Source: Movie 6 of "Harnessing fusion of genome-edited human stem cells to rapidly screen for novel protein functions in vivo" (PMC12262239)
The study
The authors work with human induced pluripotent stem cells genome-edited to express fluorescent endocytic proteins from their own loci. They fuse lines to screen pairs of endocytic proteins and organelle markers, then follow up in unfused cells.

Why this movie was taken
It is part of the live-cell follow-up on endocytic proteins and lysosomes, in cells fed 10 kDa Cascade Blue dextran, which accumulates in lysosomes. The panels, left to right, are Dnm2-GFP (dynamin2, the GTPase that cuts vesicles off the plasma membrane), AP2-RFP (an adaptor of clathrin-mediated endocytosis), Dextran-CB, and a merge (Dnm2 green, AP2 magenta, dextran blue). The caption also lists ArpC3-HaloTag, but no panel shows it. Imaging was by NSPARC confocal z-stacks (0.4 µm steps), about one stack every 3 s; whether the movie is one slice or a projection is not stated. The printed clock runs from 00:00 to 01:50, apparently min:s. Playback 5 frames/s. Scale bar 1 µm.

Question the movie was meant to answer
How do the AP2 and dynamin2 signals behave over time, in position and brightness, relative to a dextran-labelled lysosome?

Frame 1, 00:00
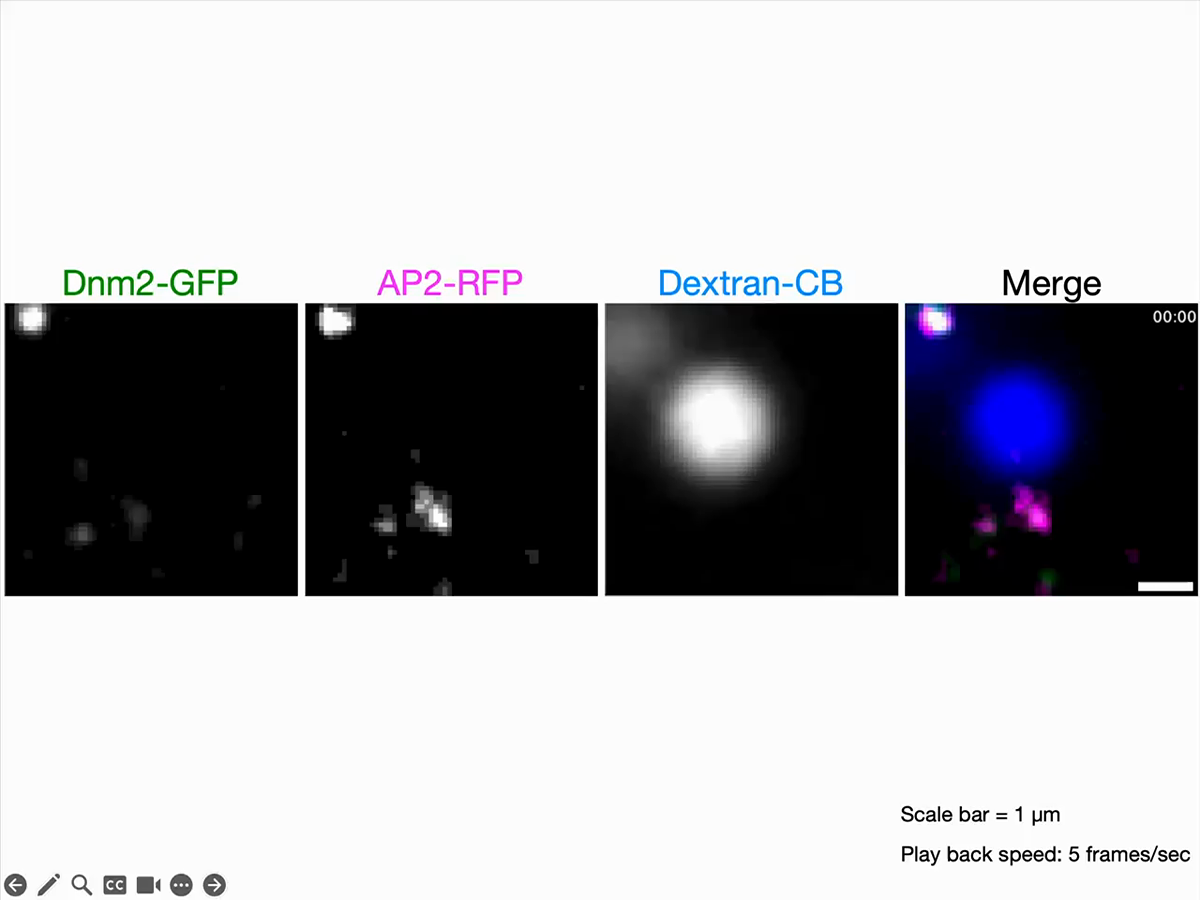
This human stem cell carries two parts of its endocytic machinery tagged at their own genes, so the signals report near-native protein levels. At the plasma membrane, AP2 binds PI(4,5)P2 and cargo and gathers clathrin into a pit over tens of seconds. Dynamin2 typically peaks late, when it constricts and cuts the neck. Internalised dextran passes through endosomes and collects in lysosomes. In other cells AP2 and clathrin are also recruited to autolysosomes, where they bud the membrane into reformation tubules [PMC7773396], and dynamin2 is reported to sever such tubules. The experiment asks whether these proteins meet a lysosome here, and in what order.

At the start, one large dextran-filled compartment about 1.8 µm across (a slight overestimate because it is saturated) dominates the field, probably a swollen lysosome or endolysosome. It has no AP2 or dynamin2 coat around its rim. The brightest part of an irregular AP2 cluster lies about 0.9 µm beyond its edge, with weaker AP2 nearer and only weak dynamin2, and a faint AP2 speck touches the margin. A compact spot rich in both proteins sits farther away, beside a dimmer dextran haze; it could be a late-stage clathrin structure or a longer-lived assembly. One time point cannot distinguish these, nor show whether the nearby AP2 is attached to the lysosome or merely lies close to it.

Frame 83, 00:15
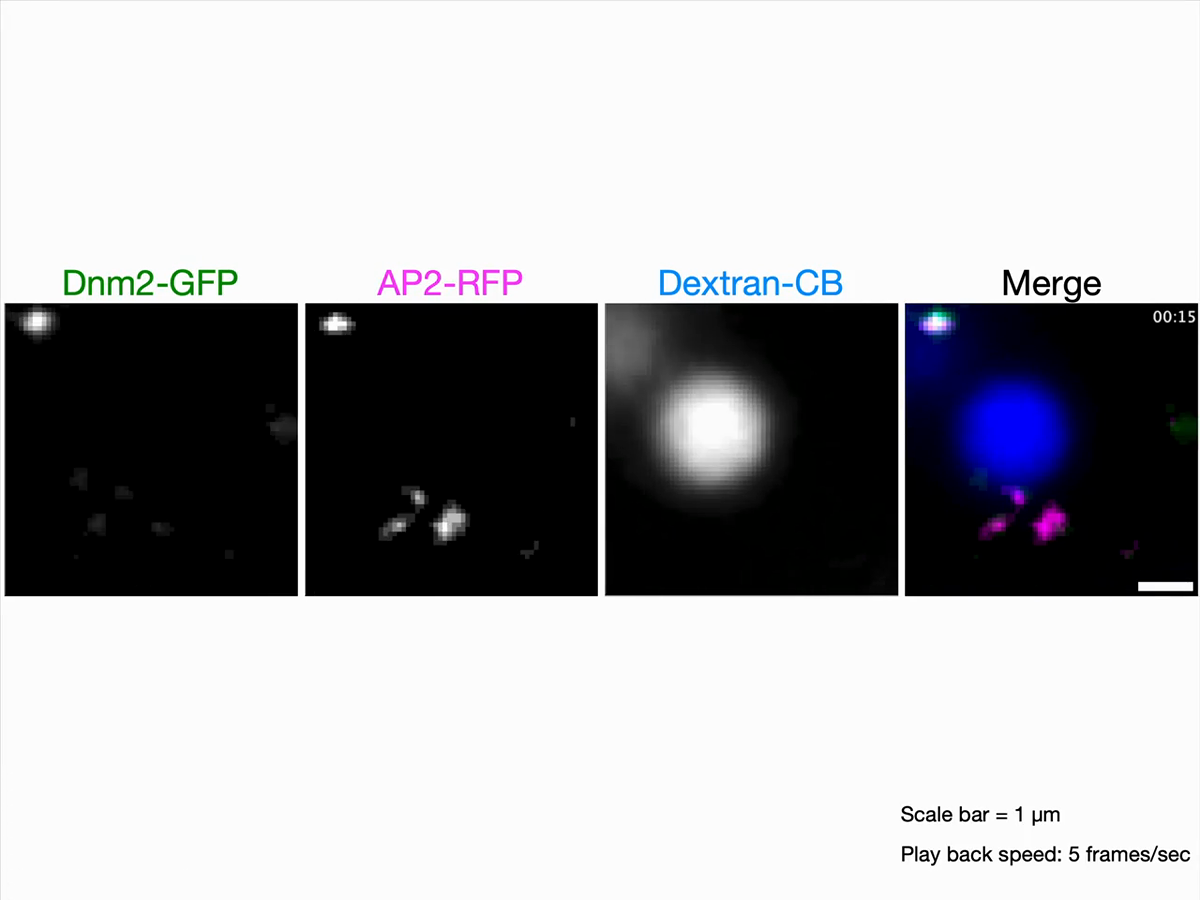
The AP2 assembly persists beside the lysosome for the full 15 s but keeps changing shape, without recruiting a clear burst of dynamin2. Its brightest part stays about 1 µm beyond the dextran edge, while weaker AP2 in between alternately links up and separates, and faint dynamin2 sits mainly on a smaller side piece. At 00:07 an arm reaches the lysosome's blurred margin; by 00:15 the group appears as three pieces, the smallest closest to the lysosome. This could be several small AP2-bearing structures jostling together, or one irregular membrane seen in changing parts. Low signal alone could make the faint links come and go, so the split is not evidence of fission.

The lysosome stays round and filled, with no visible dextran tubule, so nothing yet shows AP2 driving reformation. A faint dextran body flashes into view nearly 2 µm away at 00:10 for about a second, probably a small endosome crossing the imaged volume. The distant spot keeps both proteins throughout, though its AP2 falls to about half by 00:15. Fifteen seconds still fits either a late pit or a longer-lived assembly.

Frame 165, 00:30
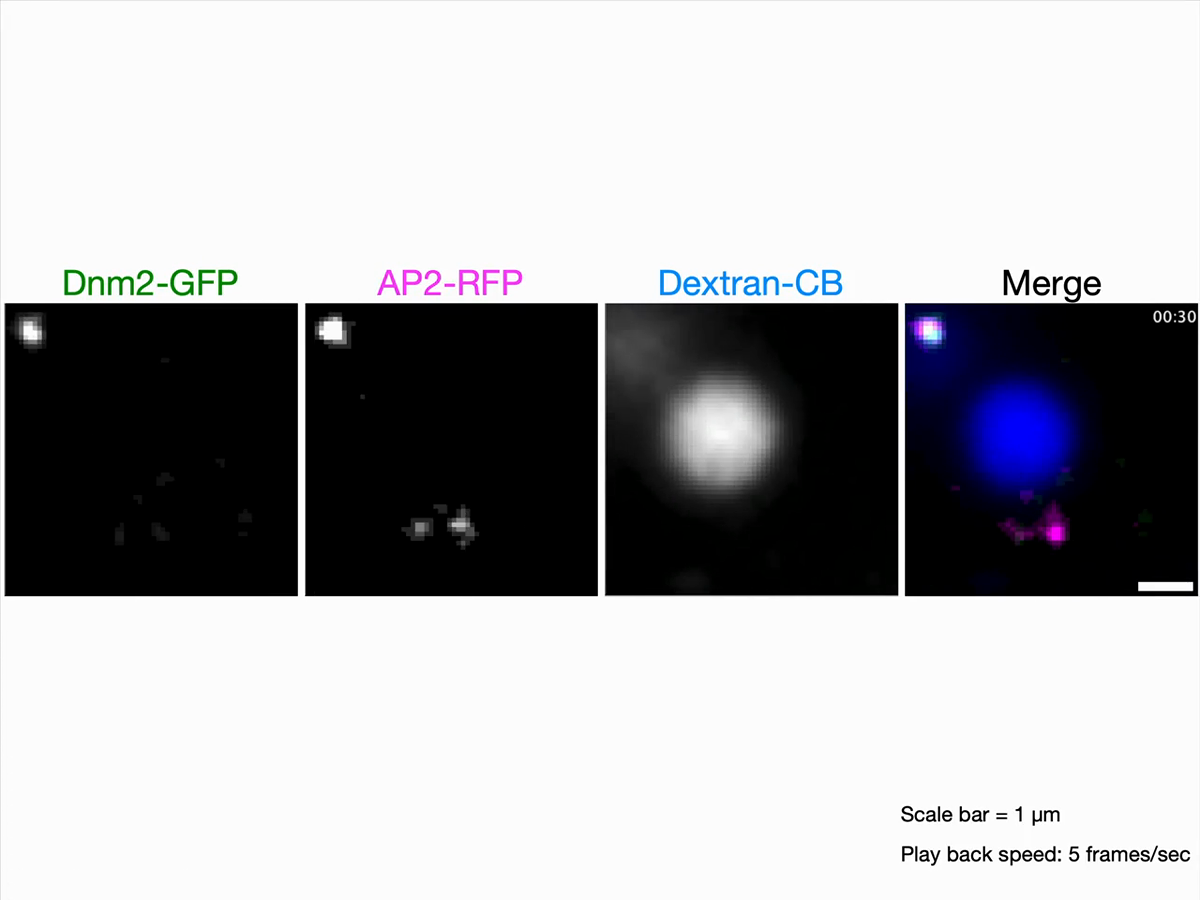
AP2 and dynamin2 make a first brief appearance at the lysosome's margin, while the nearby AP2 assembly becomes dimmer overall. At 00:27 an arm of AP2 reaches the margin; at 00:28 dynamin2 lights up at that same place with AP2 already gone, and by 00:29 both are lost. Adaptor then dynamin is the order of a coated pit, but one second of each, at low signal, fits a small membrane touching and leaving equally well. No dextran tubule or fragment follows.

The assembly's total AP2 falls to roughly half of its opening level after 00:15 and then fluctuates. Its brightest piece keeps its place about 1 µm beyond the dextran edge and still regains full brightness at 00:30, so this is loss of the weaker surrounding AP2 rather than the end of the structure. Dynamin2 there stays faint and scattered.

The distant spot looks less like a single late pit. Its dynamin2 dips to about half of its starting level at 00:22 and 00:25 and recovers by 00:27, with AP2 strong throughout. Coated structures can persist after a scission event [PMC3062526], so this could be one long-lived assembly or a site used more than once; brief dips alone may be focus.

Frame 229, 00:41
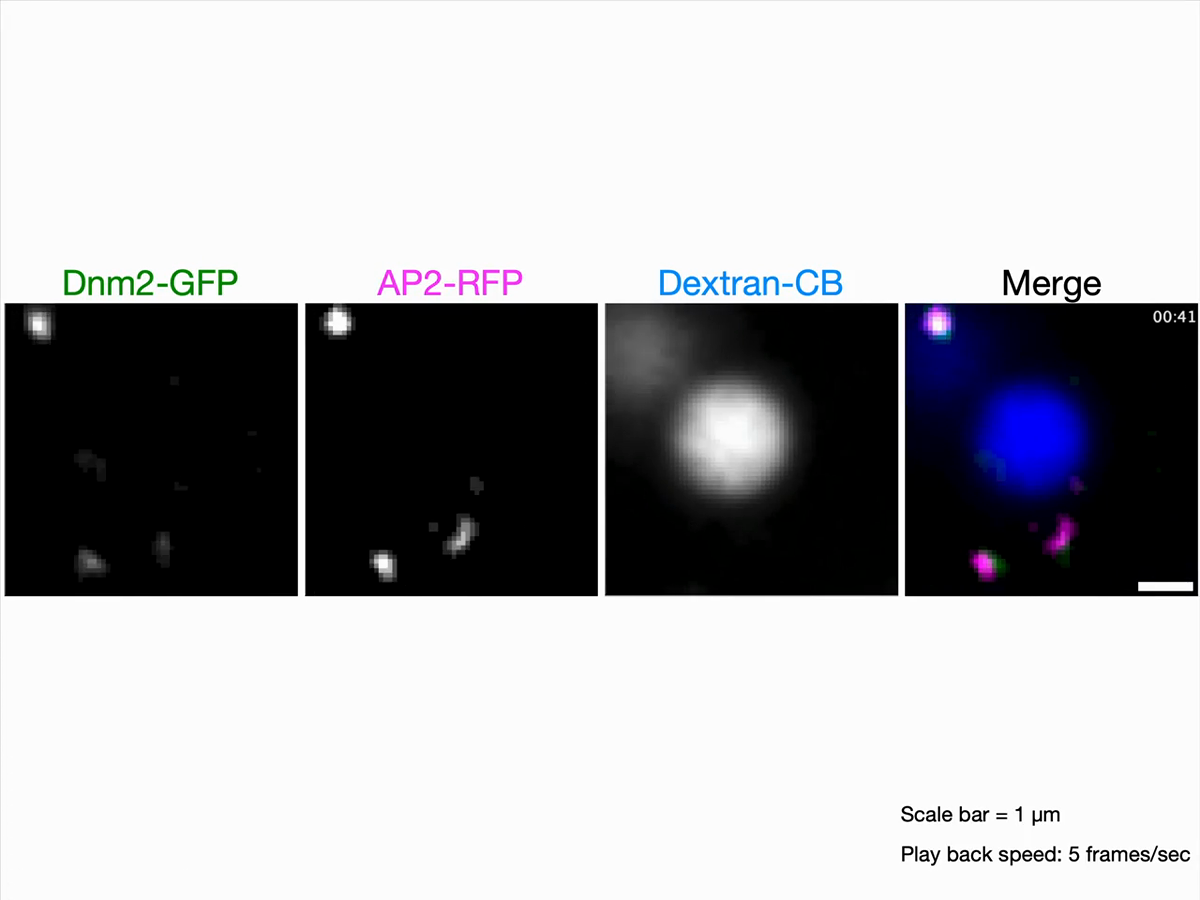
The AP2 assembly near the lysosome fades and recovers, and a second AP2-rich structure comes into view farther out. The assembly is weakest at 00:35, brightens within a second and peaks around 00:39, then appears at 00:41 as a slender, curved piece about 1.2 µm beyond the dextran edge. So rapid a recovery suggests membrane moving back into the imaged volume rather than a new coat.

At the lysosome's margin, faint dynamin2 comes and goes at the place it touched at 00:28: with a little AP2 at 00:34 and 00:37, alone at 00:36, and replaced by an AP2 speck at 00:41. Repeated visits to one place hint at a preferred site, but each lasts only a second or two.

The new spot is barely visible at 00:39 and fully bright at 00:40, about 1.8 µm from the lysosome's edge. By 00:41 it lies nearer 1.6 µm and weak dynamin2 has appeared slightly offset beside it. Coat assembly usually takes tens of seconds, so a structure moving into view is more likely than new growth; no path links it to the older assembly, so I cannot call it a released fragment.

The lysosome remains round without a tubule. The distant spot fluctuates but keeps both proteins past 40 s, favouring a persistent assembly or repeated events over a single late-stage pit.

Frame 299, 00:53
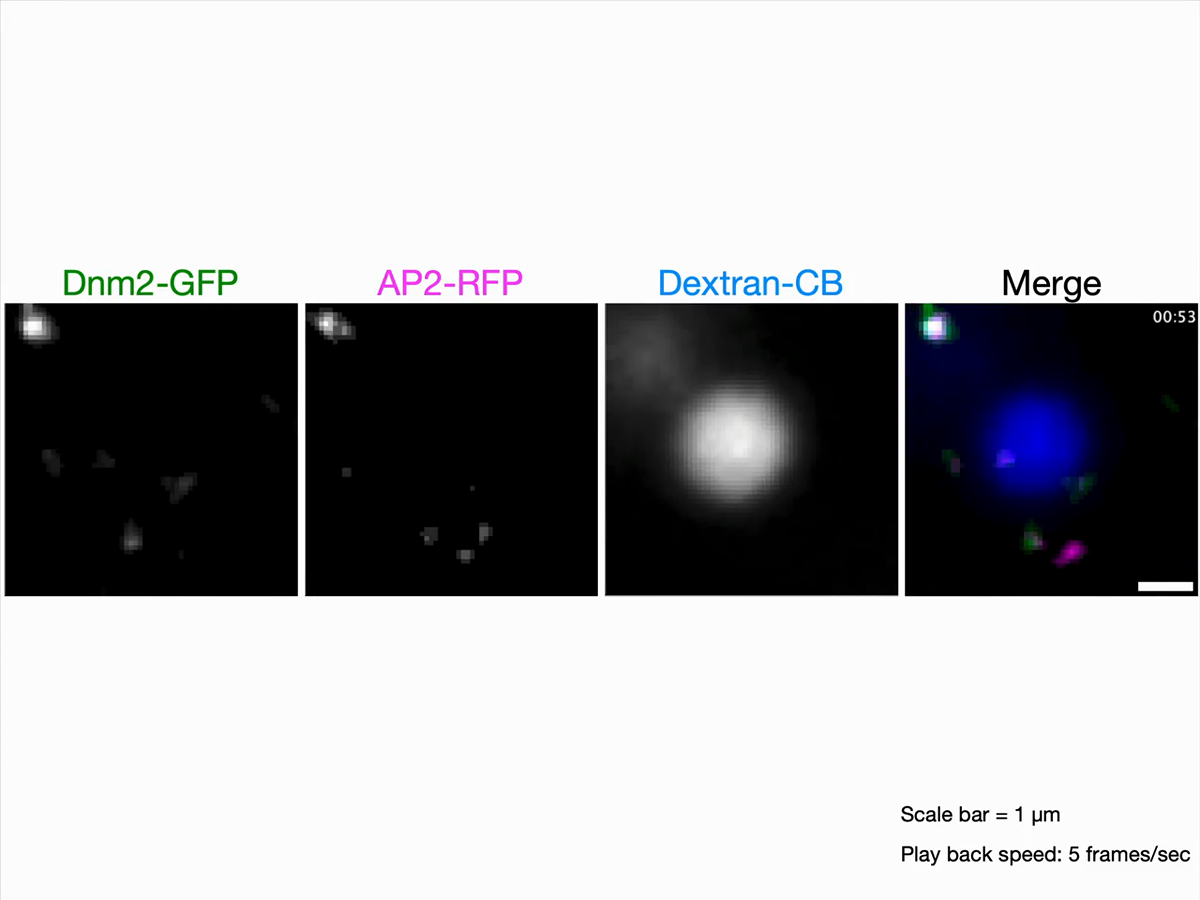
Dynamin2 and AP2 now settle at the lysosome's margin, at the place they had only touched before. A faint AP2 speck is there at 00:41–00:43. Dynamin2 flares at 00:45 and again at 00:48 with little AP2, and AP2 then joins it strongly at 00:50–00:51 before vanishing at 00:52, while weak dynamin2 stays. The strong dynamin2 therefore comes before the strong AP2, the reverse of a simple pit ending in scission, and no dextran tubule or fragment appears. A small coated membrane lingering against the lysosome, flickering in and out of detection, fits better.

Farther out, the older AP2 assembly loosens and regroups, and at 00:53 shows one brighter piece beside a second piece that has carried dynamin2 since about 00:48.

The second AP2 spot travels about 0.7 µm in 3 s, still carrying both proteins at 00:44, and is gone by 00:45. That is movement of a coated vesicle or endosome through the imaged volume, not coat growth and loss in place.

The distant structure nearly loses both proteins at 00:44 and has both back at 00:45, too fast for a coat to be rebuilt, so focus or its position at the field's edge is the likelier cause. Around 00:50–00:52 its signals spread into two lobes, as a cluster of neighbouring sites might.

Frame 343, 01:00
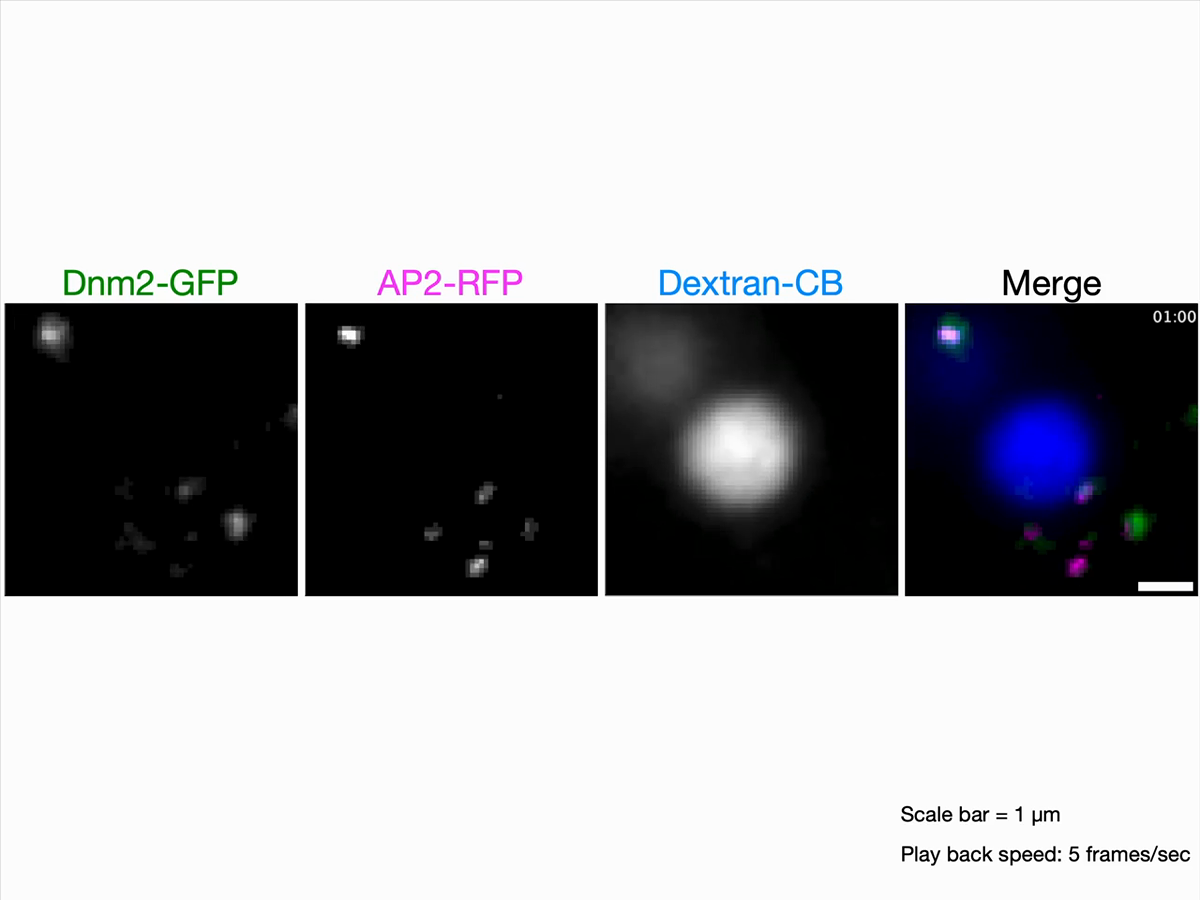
AP2 returns to the lysosome's margin and dynamin2 never leaves it, so the loss of AP2 a second or two earlier did not mark the end of a scission event. AP2 is back by 00:54, clear at 00:55, nearly absent at 00:57 and strong again from 00:58 to 01:00, while weak dynamin2 lies on or beside it in every second. With no dextran tubule or fragment visible, a small coated membrane lingering against the lysosome, or repeated attempts at one site, fits better than completed cutting.

Dynamin2 beside the older AP2 assembly persists, strengthens at 00:59, then drops by 01:00, yet AP2 remains. Some coated structures survive a scission event and dynamin can flicker on them [PMC3062526], so this neither shows nor excludes cutting; movement out of focus would look the same. Over 1 µm from the lysosome, another dynamin2 structure appears by about 00:55 and is brightest at 01:00, with a little AP2 at times. Dynamin2 dominating suggests a late-stage vesicle or a structure drifting in.

The distant structure still holds both proteins after a minute, its AP2 compact again and its dynamin2 dimmer, supporting a long-lived or repeatedly used site.

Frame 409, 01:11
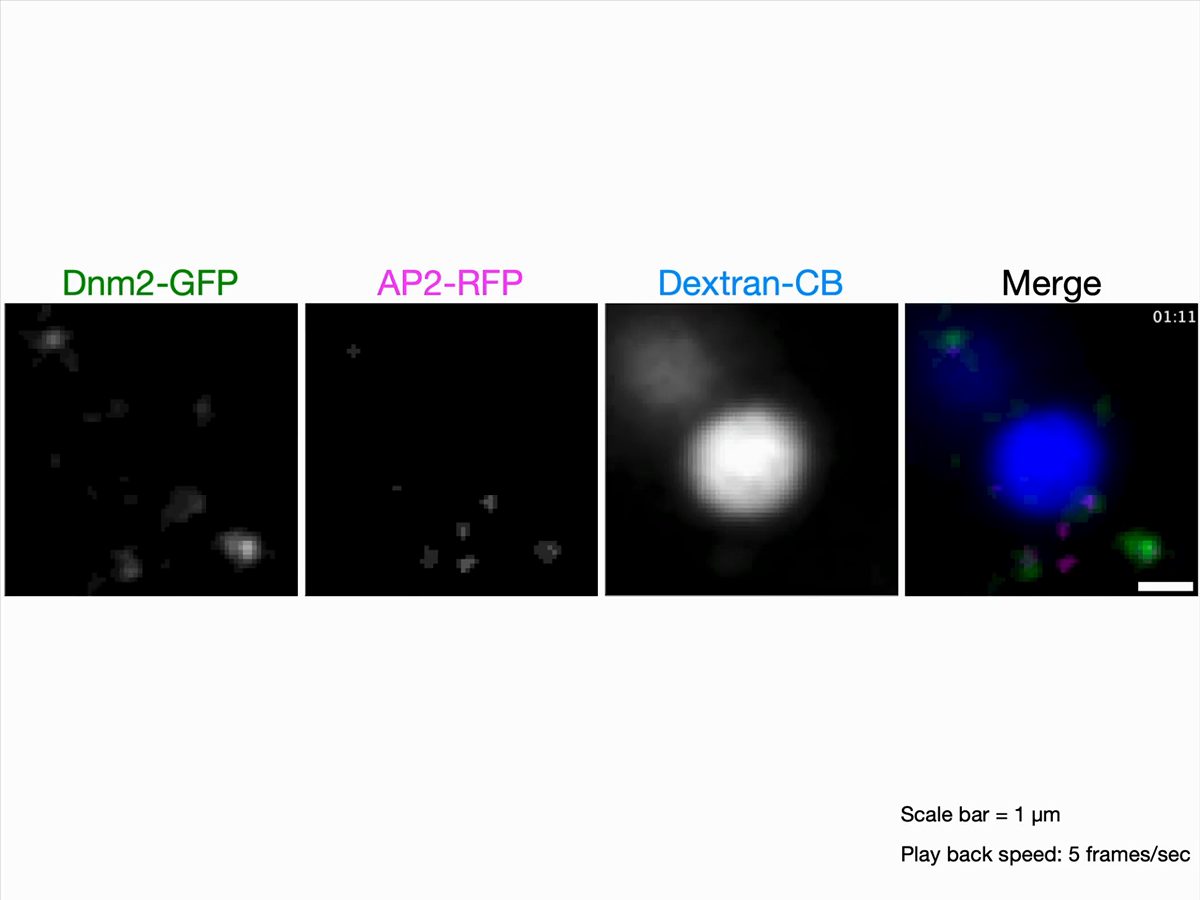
Dynamin2 and AP2 hold one place at the lysosome's margin, and only their balance changes: AP2 is strong at 01:02, dynamin2 dominates from 01:05 to 01:10, and AP2 is clear again at 01:11. The signal stays within about 0.1 µm of the same point on the lysosome as the lysosome drifts, favouring association over chance passage. At 01:03 AP2 briefly forms a strand toward the older assembly, but no dextran tubule appears. From 01:07 a separate faint dynamin2 spot begins to show on the lysosome's other side, about 0.6 µm beyond its edge and without AP2.

The distant structure loses almost all its AP2 at 01:11, challenging my long-lived-site reading. It has been flickering, weak at 01:01, 01:07 and 01:09 but bright at 01:04–01:05 and again at 01:10, so the drop takes a single second, and dynamin2 halves in that same second. A coat usually disassembles over several seconds, so sudden loss of both signals points to movement out of focus; renewed AP2 would confirm that the site survives.

Dynamin2 also continues beside the older assembly while AP2 there fades. The outermost dynamin2 structure lasts beyond 10 s and is bright at 01:11 with weak AP2, too long for one quick scission burst.

